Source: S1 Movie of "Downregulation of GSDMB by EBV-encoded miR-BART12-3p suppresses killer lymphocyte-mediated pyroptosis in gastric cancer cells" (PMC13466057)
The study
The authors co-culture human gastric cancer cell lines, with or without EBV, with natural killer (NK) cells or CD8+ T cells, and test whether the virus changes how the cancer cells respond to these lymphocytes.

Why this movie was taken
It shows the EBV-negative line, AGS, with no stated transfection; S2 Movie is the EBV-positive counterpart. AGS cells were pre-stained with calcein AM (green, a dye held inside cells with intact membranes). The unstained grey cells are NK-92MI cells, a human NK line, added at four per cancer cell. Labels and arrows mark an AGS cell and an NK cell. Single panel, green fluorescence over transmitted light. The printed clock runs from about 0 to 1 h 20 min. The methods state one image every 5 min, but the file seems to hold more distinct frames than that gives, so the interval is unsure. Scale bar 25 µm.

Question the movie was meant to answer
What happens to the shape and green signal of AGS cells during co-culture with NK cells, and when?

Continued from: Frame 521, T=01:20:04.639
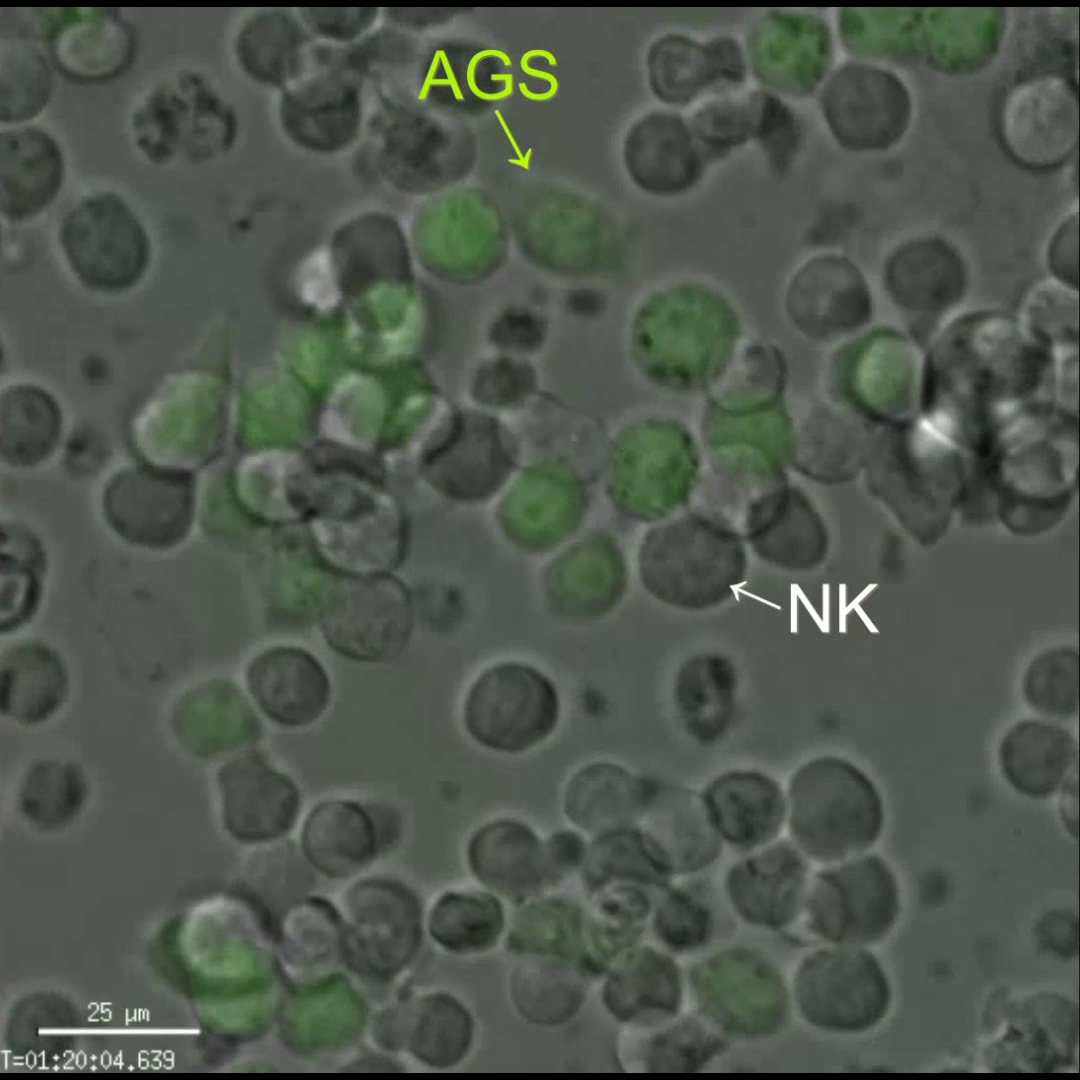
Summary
NK cells kill by binding a target and, if activating signals prevail, secreting perforin and granzymes into the contact. At the start, NK-92MI cells already touched many AGS cells, which were mostly smooth and held their calcein. The first dye-filled blebs appeared by 10 minutes and multiplied by 20. Many grew into balloons of 10 to 17 µm instead of retracting, probably because water entered through membrane pores faster than the cells could repair them. Abrupt calcein loss began between 25 and 30 minutes, spread through the central group by 40 and reached most of the left cluster by 50. The labelled AGS cell carried a bud by 20 minutes and lost its 14 µm balloon and most of its dye between 55 and 60, among the last to do so. Granular, faintly stained bodies remained. From 60 to 80 minutes no further rupture was visible, while probable NK cells kept crawling over the remains.

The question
The movie answers the shape and dye question clearly, to within about five minutes. AGS cells showed no blebs at 0 minutes, were blebbing but bright at 20, a mixture of ballooned and dimmed at 45, and all dim by 60, as the 65- and 80-minute frames confirm. Some bodies faded gradually while their balloons grew, but most dye went abruptly, body and balloon together, indicating membrane rupture. Early signals are saturated, so small leaks before about 25 minutes could be missed. The cause is answered only partly: the sequence fits NK-driven lysis, but this field has no AGS cells without NK cells, and calcein cannot distinguish perforin from caspase or gasdermin routes. Bright AGS-EBV cells in S2 Movie and control AGS cells in S9 Movie that keep their dye for two hours or more make light damage alone unlikely. S2 shows no such wave of ballooning, and gasdermin B isoform 3 brings ballooning to EBV-positive cells in S6, so gasdermin B, which granzyme A can activate (PMC10154425), is a good but unproven candidate here.

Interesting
Swelling went into balloons, not bodies. A round cell near the labelled one stayed about 16 µm wide while its probable balloon reached about 17 µm, roughly doubling total volume. The cortex may resist swelling where still attached. Moderately sure; test with volume imaging, membrane and actin labels, and osmotic protectants.

Lysed bodies kept their outlines and a nearly steady, faint calcein signal, falling only about a tenth in 20 minutes. Calcein may be bound or trapped in organelles, and keratin or crosslinked protein may hold the shape. Sure of the retention, unsure why; test with organelle markers, a membrane-impermeant DNA dye and photobleaching.

AGS cells lysed at different times, much of the left cluster after the central group, and the labelled cell died with no NK contact visible in any recorded image. Differences in attack time, membrane repair or the adding up of sublethal hits, as seen with killer T cells (PMC8410835), could explain the spread; unseen contacts could explain the labelled cell. Low confidence, from one field; test by tracking NK degranulation and target calcium entry every few seconds in three dimensions.

